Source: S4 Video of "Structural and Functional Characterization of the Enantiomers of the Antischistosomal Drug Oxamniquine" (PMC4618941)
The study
The authors separate the two mirror-image forms (R and S) of oxamniquine, solve structures of each bound to a parasite sulfotransferase, and test each form and the racemic mixture on Schistosoma mansoni worms in vitro.

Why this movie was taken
It is one of four showing worm movement after diluent (DMSO), racemate or a single enantiomer. Adult male worms from mice were exposed to drug for 30 min, washed and kept in drug-free medium at 37°C; they were watched under a stereomicroscope and scored on motility and appearance after 2 to 3 weeks. The caption gives this treatment as 4 µg (probably per mL) of R-enantiomer, "Fraction 2". The caption's fraction numbering disagrees with the main text, so which enantiomer was used is not fully certain; the text's citation of the videos also leaves the dose unclear. Single view of one group of worms, no fluorescent marker. Day of filming, frame interval and scale are not stated.

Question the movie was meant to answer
How do the worms look and move after this treatment, and does this differ between individuals?

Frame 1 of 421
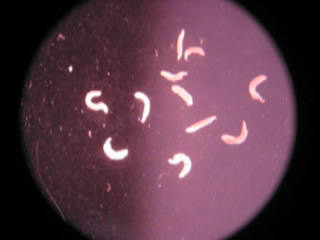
Eleven adult male *Schistosoma mansoni* lie separately in the dish, with no females visible. A male is a flattened, muscular worm whose side folds form the canal that holds the female. Beneath its living syncytial skin, the tegument, lie circular, longitudinal and diagonal muscles. Contraction along one side bends the body, coordinated waves shorten and extend it, and the oral and ventral suckers provide grip.

Oxamniquine is known from other work to be a prodrug. A parasite sulfotransferase transfers sulfate onto it, and the unstable product breaks down into a reactive species that alkylates DNA and other macromolecules. Death is therefore slow, so a 30 min exposure is judged days to weeks later. The movie asks how much neuromuscular function survives after one enantiomer, probably R.

The worms now hold varied postures: some are nearly straight, others bent into C, U or hooked shapes, and one curls back into an S. Their bodies look whole, with no obvious fragmentation, and several are thick, which could mean contraction. The curves may be active bending or fixed contracture; one frame cannot separate these or show who is alive. The whiter look of worms over the dark background is probably lighting, so it should not be read as drug damage.

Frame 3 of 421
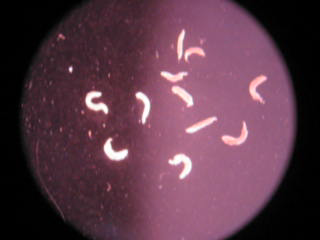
At least one worm probably still has working body-wall muscle. In the hooked worm beside the S-shaped one, the bent end draws in slightly toward the body and the bend loosens a little, while its neighbours keep their shapes. This would fit a small change in longitudinal muscle tone, with the contracted side relaxing or the opposite side pulling. The thick, nearly straight worm close to it also changes the outline of one end, which looks more flared, perhaps a local twitch or twist, but this is near the limit of what can be resolved.

The S-shaped worm and most others only share a slight common displacement, which comes from the dish or camera and is not locomotion. Their fixed curves over two frame steps do not mean paralysis or death, because schistosomes can pause between contractions. So the first hint is of uneven motility between individuals, with no travel or whole-body wave yet.

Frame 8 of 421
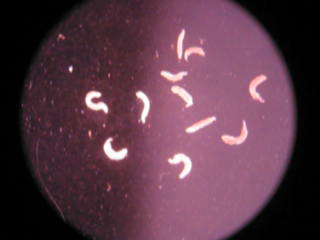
The S-shaped worm now probably shows muscle activity of its own: its free end, nearly straight before, dips toward the inside of the curve and tightens the bend, while the opposite hooked end barely changes. That fits the longitudinal muscle shortening along the inner face of one end, a local contraction rather than a wave running down the body. So its stillness in the last interval was a pause, not paralysis.

The thick C-shaped worm below it behaves similarly, as its narrow end curls slightly further inward over several frames while the broad part of the body holds its shape. The thick, nearly straight worm keeps its lower tip turned in as a small foot, so the change seen there earlier is a held bend. In these three the tip moves more than the trunk; probably the thin ends still respond while the trunk stays tonically contracted or at rest.

The S-shaped worm's neighbour is an exception. Its lower half bends slightly the opposite way to its hooked upper end, so the body becomes a shallow S and muscle in the trunk is probably active too.

The other worms keep their postures, and none travels.

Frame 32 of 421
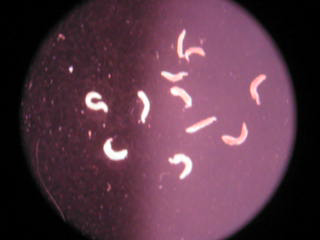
Several of these worms still drive their body-wall muscle, in both directions, so at least their bends are not fixed contractures. The thick C-shaped worm uncurls its narrow end and then hooks it inward again, a full relax-and-contract cycle that passive drift would not easily produce. The S-shaped worm keeps pulling its free end inward until the loop nearly closes, while the worm beside it loosens its hooked end.

The outermost C-shaped worm, near the edge of the field, opens its bend by swinging one whole limb and drawing its end into a thin stalk, so activity is not limited to the tips. Longitudinal muscle on the inner side is probably relaxing there, and circular muscle may squeeze the end thinner. In the close pair, the straighter worm bends its lower end over until it meets its arched partner, probably by longitudinal contraction on the side facing it.

The straight worm and the one with two bends hardly change, so motility is uneven. Still no worm travels or sends a wave along its body. Worms in this study's diluent movie also stay nearly in place, so the lack of travel alone does not show weakened coordination.

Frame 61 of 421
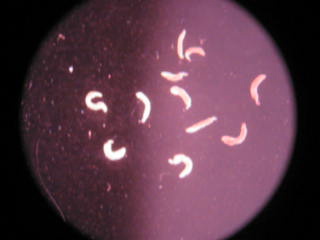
The worms keep alternating contraction and relaxation, which strengthens the case for living, responsive muscle rather than rigid contracture. The S-shaped worm first finishes its earlier pull, bringing its free end just to the body, and then reverses: the free end lifts away and the loop reopens, as expected if longitudinal muscle on the inner side relaxes while the outer side probably shortens. Its neighbour does the opposite, bending one end over so that its loosened body becomes an even bow.

In the thick C-shaped worm, the narrow end first opens a little, then the broad limb also swings up and the whole C tightens, so its trunk is not passive. In the close pair, the straighter worm releases its bent lower end and parts from its arched partner, so that contact was brief and shows no sign of sucker attachment. By the end of the interval it is bending toward its partner again.

The straight worm still hardly changes. Opposite movements in neighbouring worms rule out a shared drift, but these are slow bends in place, with no travelling wave or locomotion.

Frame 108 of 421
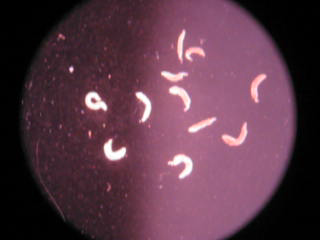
The worms now show length changes as well as bends, so more than one muscle layer is probably working. The hook-shaped worm below the straight one stretches its knobbed end into a long, thin stalk, as expected when circular muscle squeezes that part while longitudinal muscle relaxes. The straight worm does the reverse, drawing in its thin end and losing about a tenth of its length, probably through longitudinal contraction on both sides at once. So it is not inactive, although a tilt out of the viewing plane could mimic part of either change.

In the close pair, the straighter worm keeps its lower end bent against its partner for about the first half of the interval, then straightens and parts from it; its mid-body width stays the same, so this is release of a bend rather than elongation.

The S-shaped worm opens its loop further, holds it open, then curls its free end in over about 15 frames until the loop closes against its own body. A long open phase followed by a quicker closure fits active contraction rather than drift. Meanwhile the thick C-shaped worm unhooks its narrow end.

Elongation and shortening are the parts of a crawling cycle, but here they occur in separate worms, and none travels.

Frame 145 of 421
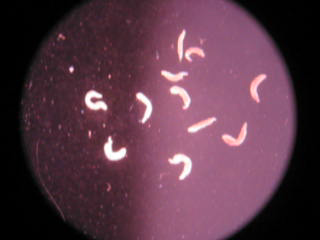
The worms now mix long holds with quick movements. The S-shaped worm keeps its free end pressed against its body for nearly the whole interval, then lifts it off rapidly at the very end, reopening the loop. The earlier pattern of long opening and quicker closing is therefore not fixed: here the release is the fast step. Inner longitudinal muscle may relax as the outer side contracts, or a sucker gripping the worm's own body may let go; the movie cannot separate these.

The thick C-shaped worm gradually pushes its narrow end out into a thin, knobbed stalk while the broad trunk barely changes. Circular muscle probably squeezes this part longer. In males the region in front of the canal is slender and carries the suckers, so this is probably the head probing. The hook-shaped worm below the straight one does the opposite, drawing its long stalk back into a short, blunt end early in the interval and keeping it there, as local longitudinal shortening would do.

The thick hooked worm below the close pair straightens its lower tip, then curls it again. Most others change little, and none travels.

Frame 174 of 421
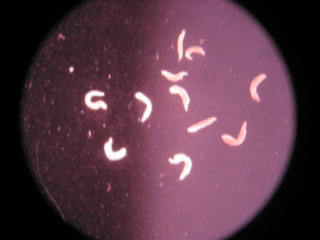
The S-shaped worm now gives better evidence that it opens its loop by active muscle. Its free end keeps swinging away from the body after it has come off, and the tip briefly bends outward, opposite to its former curl. A sucker letting go, or inner muscle merely relaxing, would hardly carry it that far, so longitudinal muscle on the outer face is probably shortening. The limb then swings back more slowly, straightens and looks longer, with the loop still open; circular muscle may be lengthening it, though tilt could contribute.

The hooked worm below the close pair repeatedly straightens and curls its narrow lower tip while the trunk holds its bend. This repeated local cycling suggests that nerve and muscle there still work together, possibly as probing.

The thick C-shaped worm keeps its stalk extended, and most others barely change. Activity remains local and uneven. In the study's diluent movie the worms coil and straighten most of the body over far fewer frames, which suggests these are less mobile, although the frame intervals may differ.

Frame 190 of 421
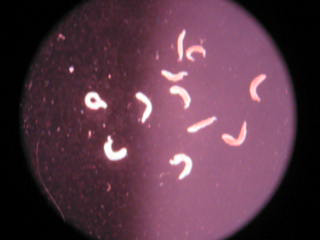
The S-shaped worm completes another open-and-close cycle: after its outward swing, the free limb curls steadily back until it meets the body and closes the loop, while the opposite end stays put. Longitudinal muscle on the inner face is probably shortening in a graded way, with the outer side giving way. This closure is gradual, unlike the quick one I described earlier, so the worm repeats the posture without a fixed speed. Contact alone does not show that a sucker attaches.

The hooked worm below the close pair draws in its extended lower tip midway through the interval and keeps it shorter and blunter, another local retraction or curl. At about the same time, the thick C-shaped worm's narrow end thins into a more distinct knobbed stalk, probably by circular squeezing. The bowed worm of the close pair later arches more strongly.

Most other worms hold their postures. Neuromuscular activity persists in some individuals, but still produces no travel.

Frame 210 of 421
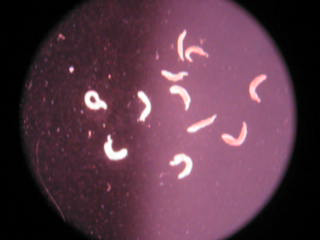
The S-shaped worm holds its loop shut, but the muscle in it is not locked: the round gap stretches into an oval and the protruding end bends gradually downward. Longitudinal muscle along one face of that end is probably shortening, so the end I described as staying put can bend too.

In the close pair, the bowed worm swings its outer limb from a downward hook to an outward reach about midway through, then keeps it extended, while the lower end of its straighter neighbour curves toward it. The two end up touching or nearly so, with no sign of a grip.

The straight worm re-extends its thin end and bends it away from the body's line, so this quiet individual also has working muscle on one side of that tip. The S-shaped worm's neighbour holds its bend until late, when its tapered lower end quickly becomes blunt and flared. This could be a local contraction, a twist, or a sucker turned into view. The hooked worm below the close pair extends, curls and re-extends its lower tip, continuing its cycling. The other worms change little, and none travels.

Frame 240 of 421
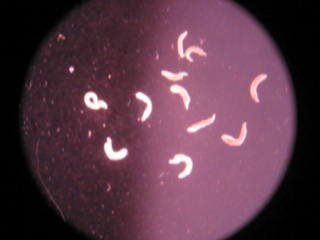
The S-shaped worm tightens a loop it had already closed, so its muscle is still adjusting tension during a held posture. Early in the interval the oval gap shrinks, a notch opens between the loop and the protruding end, and that end arches into a hump and stays there. Inner-side longitudinal muscle is probably shortening further, perhaps with the overlapping ends sliding past each other.

Its neighbour's flared lower end quickly narrows to a taper, so the flare was brief and not swelling or tissue damage; a passing contraction, a twist or a sucker turning away would all fit. The hooked worm below the close pair curls and extends its lower tip twice more. The thick C-shaped worm broadens its stalk into a cone, thins it again and then thickens it, as alternating longitudinal and circular contraction could do.

In the close pair, the straighter worm bends its lower end against its partner late on. The straight worm bends its thin end still more steeply away from its trunk and holds it, probably by longitudinal contraction on one side of the tip. The other worms change little, and none travels.

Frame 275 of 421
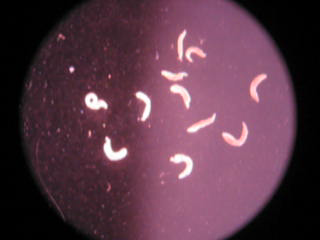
The S-shaped worm keeps shortening muscle around its closed loop: the oval gap shrinks early to a small round hole and stays small, while the bent free end holds its hump. This sustained, graded tightening fits tonic longitudinal contraction on the inner face, though overlapping body parts could also fill the gap.

In the close pair, the straighter worm releases its lower bend and straightens, so the two part again; relaxation of longitudinal muscle on the bent side would explain this, since its mid-body does not become thinner, and again nothing suggests a sucker grip. The hooked worm beneath them curls its lower tip inward, extends it, briefly flicks it outward, then brings it back, so muscle on both sides of that tip probably works.

The sharply bent worm near the straight one, quiet in recent intervals, rounds its angular bend into an even U late on, so it too is responsive. The straight worm keeps its thin end bent away from its trunk throughout. The thick C-shaped worm again thins its stalk. None travels.

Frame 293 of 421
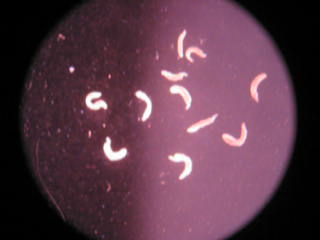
The S-shaped worm releases the loop it had been tightening, so that sustained closure was a reversible hold and not a fixed contracture. Through the first part of the interval it stays closed; then the gap widens, the overlapping ends part, and the free limb swings out quickly to lie straight and well clear of the body. Longitudinal muscle on the inner side is probably relaxing while the outer side shortens. The opposite end keeps its hump throughout, so the two ends are controlled separately.

The hook-shaped worm below the straight one draws its blunt, knobbed end into a slimmer, pointed one and keeps it, as local circular squeezing could do, though a twist would look similar. The sharply bent worm turns its even U angular again, reversing its recent rounding. The straight worm begins to release its bent thin end late on, bringing it closer to the line of its trunk without becoming longer, and the straighter worm of the close pair shortens a little.

The other worms mostly hold their postures, and none travels.

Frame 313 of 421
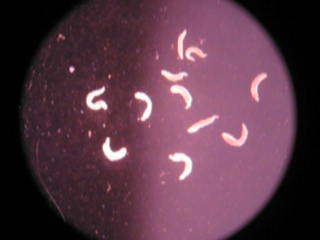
The S-shaped worm goes beyond opening its loop and now reaches outward with the freed limb. The blunt end swings steadily away from the body, and the limb then lengthens and narrows to a tapered tip that bends outward, against its former curl. Outer-side longitudinal muscle is probably turning the limb while circular muscle squeezes it longer. Some tilt could add to the apparent length, but the gradual narrowing as the limb extends favours active elongation. This strengthens my earlier, tentative suggestion of circular muscle activity in this worm. The opposite end keeps its hump, again showing local control. The reach may be probing, though the movie cannot identify the tip as the head.

The straight worm carries its thin end past the line of its trunk and hooks it to the other side, so it can bend this tip both ways. The S-shaped worm's neighbour bends its upper end slightly further inward, and the thick C-shaped worm's stalk becomes a little thicker and less knobbed, both small changes in local muscle tone. Most other worms hold their postures, and the reach does not become locomotion.

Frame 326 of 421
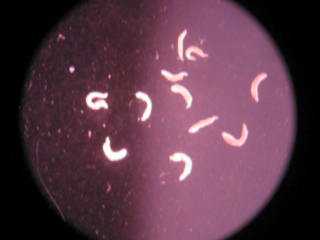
The S-shaped worm ends its outward reach and folds the limb back, bending different parts of it in opposite directions. It first reaches slightly farther for about a third of the interval, then swings the limb inward quickly, within about ten frames, until it lies almost parallel to the humped end with a narrow gap between them. Its tip stays bent outward throughout. Longitudinal muscle on the inner face is probably shortening near the base of the limb while the outer face still holds the tip. That makes simple recoil of the whole limb less likely and suggests that control is local within one limb, as well as between the two ends. This fold is faster than its earlier closures, so the muscle can still contract briskly. The limb also looks thicker and shorter than at full reach, probably because circular muscle is relaxing.

The hooked worm below the close pair stretches its lower tip into a point, then curls it back, repeating its earlier cycle. The others mostly hold their postures, and none travels, so activity remains concentrated in a few individuals.

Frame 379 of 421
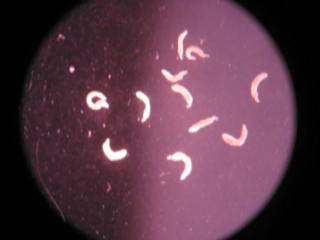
The S-shaped worm closes, reopens and closes its loop again, so its muscle is switching between bending and release faster than in the long holds seen earlier. The free limb folds in at the start and stays against the body for about half the interval. It then lifts off twice, briefly, the second time swinging its tip farther out, and is back in contact each time within a few frames. Inner longitudinal muscle is probably contracting and letting go in turn, and these short releases make lasting sucker attachment unlikely.

Quieter individuals respond too. The worm with two bends loses the flick at one end and settles into a V, and the S-shaped worm's neighbour straightens its lower half late on. The straight worm shortens to its smallest length of the interval near the start, then slowly lengthens again. In the close pair, the straighter worm bends its lower end against its partner midway, then releases it, while the partner flicks up its outer end. The thick C-shaped worm's knobbed stalk thickens into a cone, while the hook-shaped worm below the straight one stretches its blunt end thinner, probably by circular squeezing. None travels.

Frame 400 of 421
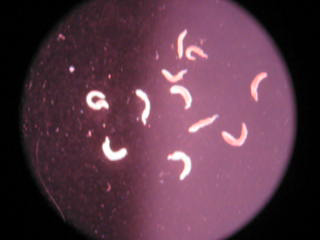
The worms are still switching parts of the body between contraction and release, and the trunk now joins in for a worm that had mostly moved its tip. The hooked worm below the close pair changes late from a shallow slope to a stronger, more even arch, with its upper end thickening and its lower tip turned inward. Longitudinal muscle along the inner face is probably shortening over much of its length, so the trunk I described as holding its bend is not fixed.

The S-shaped worm parts its loop again and keeps the gap open, while the opposite end stays humped. In the thick C-shaped worm, the narrow cone hooks briefly inward, then extends into a thin stalk, as longitudinal shortening followed by circular squeezing would do. The S-shaped worm's neighbour turns its lower tip into a small flared foot, holds it, then draws it out to a taper, which could be a local twist or a sucker passing through view.

None travels.

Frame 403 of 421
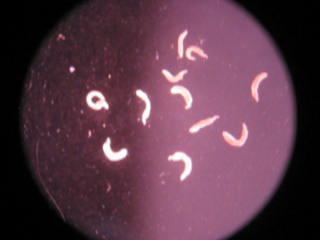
The S-shaped worm closes its loop again, with a quick local contraction of the free limb. The tip bends down and inward, nearly reaches the humped end within one frame step, and then rests against or over it, so the open C becomes a ring around a small round gap. The far side of the ring and the protruding tip barely move, so the bending is concentrated in the last part of the limb. Longitudinal muscle on the inner face there is probably shortening while the outer face gives way. The gap left open in the last interval was therefore another pause in the cycle, not exhaustion of the muscle. Contact alone still does not show that a sucker grips.

The thick C-shaped worm's stalk may be slightly shorter and thicker at its base, but this is near the limit of resolution. The other worms hold their postures, which over so short a time says nothing about paralysis.

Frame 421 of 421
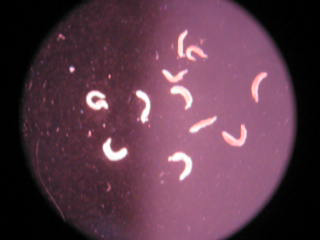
The S-shaped worm lets go of its loop once more, ending the movie mid-cycle with its muscle still switching between contraction and release. It holds the ring shut for just over half the interval. The free limb then lifts off the humped end and straightens, reopening a C, while the hump barely changes. Inner longitudinal muscle in that limb is probably relaxing as the outer side shortens, and the brief contact again argues against lasting sucker attachment.

Its neighbour draws its tapered lower tip into a blunt foot and keeps it, and the straight worm pulls in its thin end slightly; local longitudinal shortening would explain both. The straighter worm of the close pair turns its lower end toward its partner.

So over the whole movie, several worms keep responsive body-wall muscle, but activity differs greatly between individuals and none travels. Worms in the study's diluent movie hardly travel either, so the lack of travel need not be a drug effect. What does differ is posture: diluent worms are longer and slimmer and bend the whole body, changing shape as much in about 10 frames as these do in about 400. That suggests reduced motility here, although frame interval and filming day may differ.

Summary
A male schistosome moves by setting longitudinal muscle, which bends or shortens the body, against circular muscle, which lengthens it (PMC3894222); nerves coordinate both, and suckers provide grip. Oxamniquine is known to need activation by a parasite sulfotransferase, after which it forms adducts with DNA and other macromolecules (PMC7454593). It kills slowly, so surviving movement reports remaining neuromuscular function.

The real frame interval is unknown, so times are frame numbers. Eleven separate males began in varied postures (frame 1). The S-shaped worm closed its loop by 108, reopened and swung outward by 174, and was closed again by 190. It tightened the loop to 275, released it by 293, reached out to about 317 and quickly folded the limb back by 326. It then cycled faster, ending open at 421. The thick C-shaped worm extended a knobbed stalk from about 145, then repeatedly thickened and thinned it. The hooked worm below the close pair curled and extended its tip throughout, and the straighter worm of the pair repeatedly bent against its partner and released. The straight worm slowly shortened and re-lengthened by about a tenth and swung its thin end from side to side. No worm travelled, sent a clear wave along its body or visibly broke up.

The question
These treated worms look whole and several are alive, making slow, reversible bends in place. Activity clearly differs between individuals: the S-shaped worm, its neighbour, the hooked worm below the close pair and the thick C-shaped worm moved most, while the worm with two bends held almost one posture until about 345. Even quiet worms moved (97, 210, 379), so stillness is not death.

Compared with the study's other movies, these worms look less mobile and more contracted. Over 10 frames about 4% of their silhouette changed, against 17% with diluent, 14% in the S-enantiomer movie and 3% with 8 µg racemate. Diluent worms were also slimmer, about nine times as long as wide against about six here. The frame interval may differ between movies, but even over 400 frames these worms changed only 18%. This is one dish per treatment, and the filming day, dose and enantiomer are uncertain, so it suggests a drug effect without proving it or ranking the enantiomers.

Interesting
First, the S-shaped worm keeps one end bent almost throughout, most clearly as a hump from about 225, while the other limb repeatedly opens and closes. This suggests separate control of tonic and phasic contraction. I am fairly sure of the pattern, less so of its cause; one end could be damaged. Higher-resolution tracking of treated and DMSO worms, then muscle and nerve staining, would test this.

Second, the thick C-shaped worm repeatedly reshapes its narrow end (145 to 400). It may be the head probing with its suckers. I am moderately sure; close-up imaging of the suckers and a choice of surfaces would test it.

Third, movement here is mostly confined to the ends of short, thick worms, while diluent worms coil and straighten the whole body although they too hardly travel. The trunk muscle may be held in tonic contraction, or its nervous drive may be weakened. I am fairly sure of the difference between these two movies, unsure of its cause. Adding serotonin, which stimulates schistosome movement (PMC3894222), to treated and DMSO worms filmed at the same rate and magnification could separate a weak drive from locked muscle.

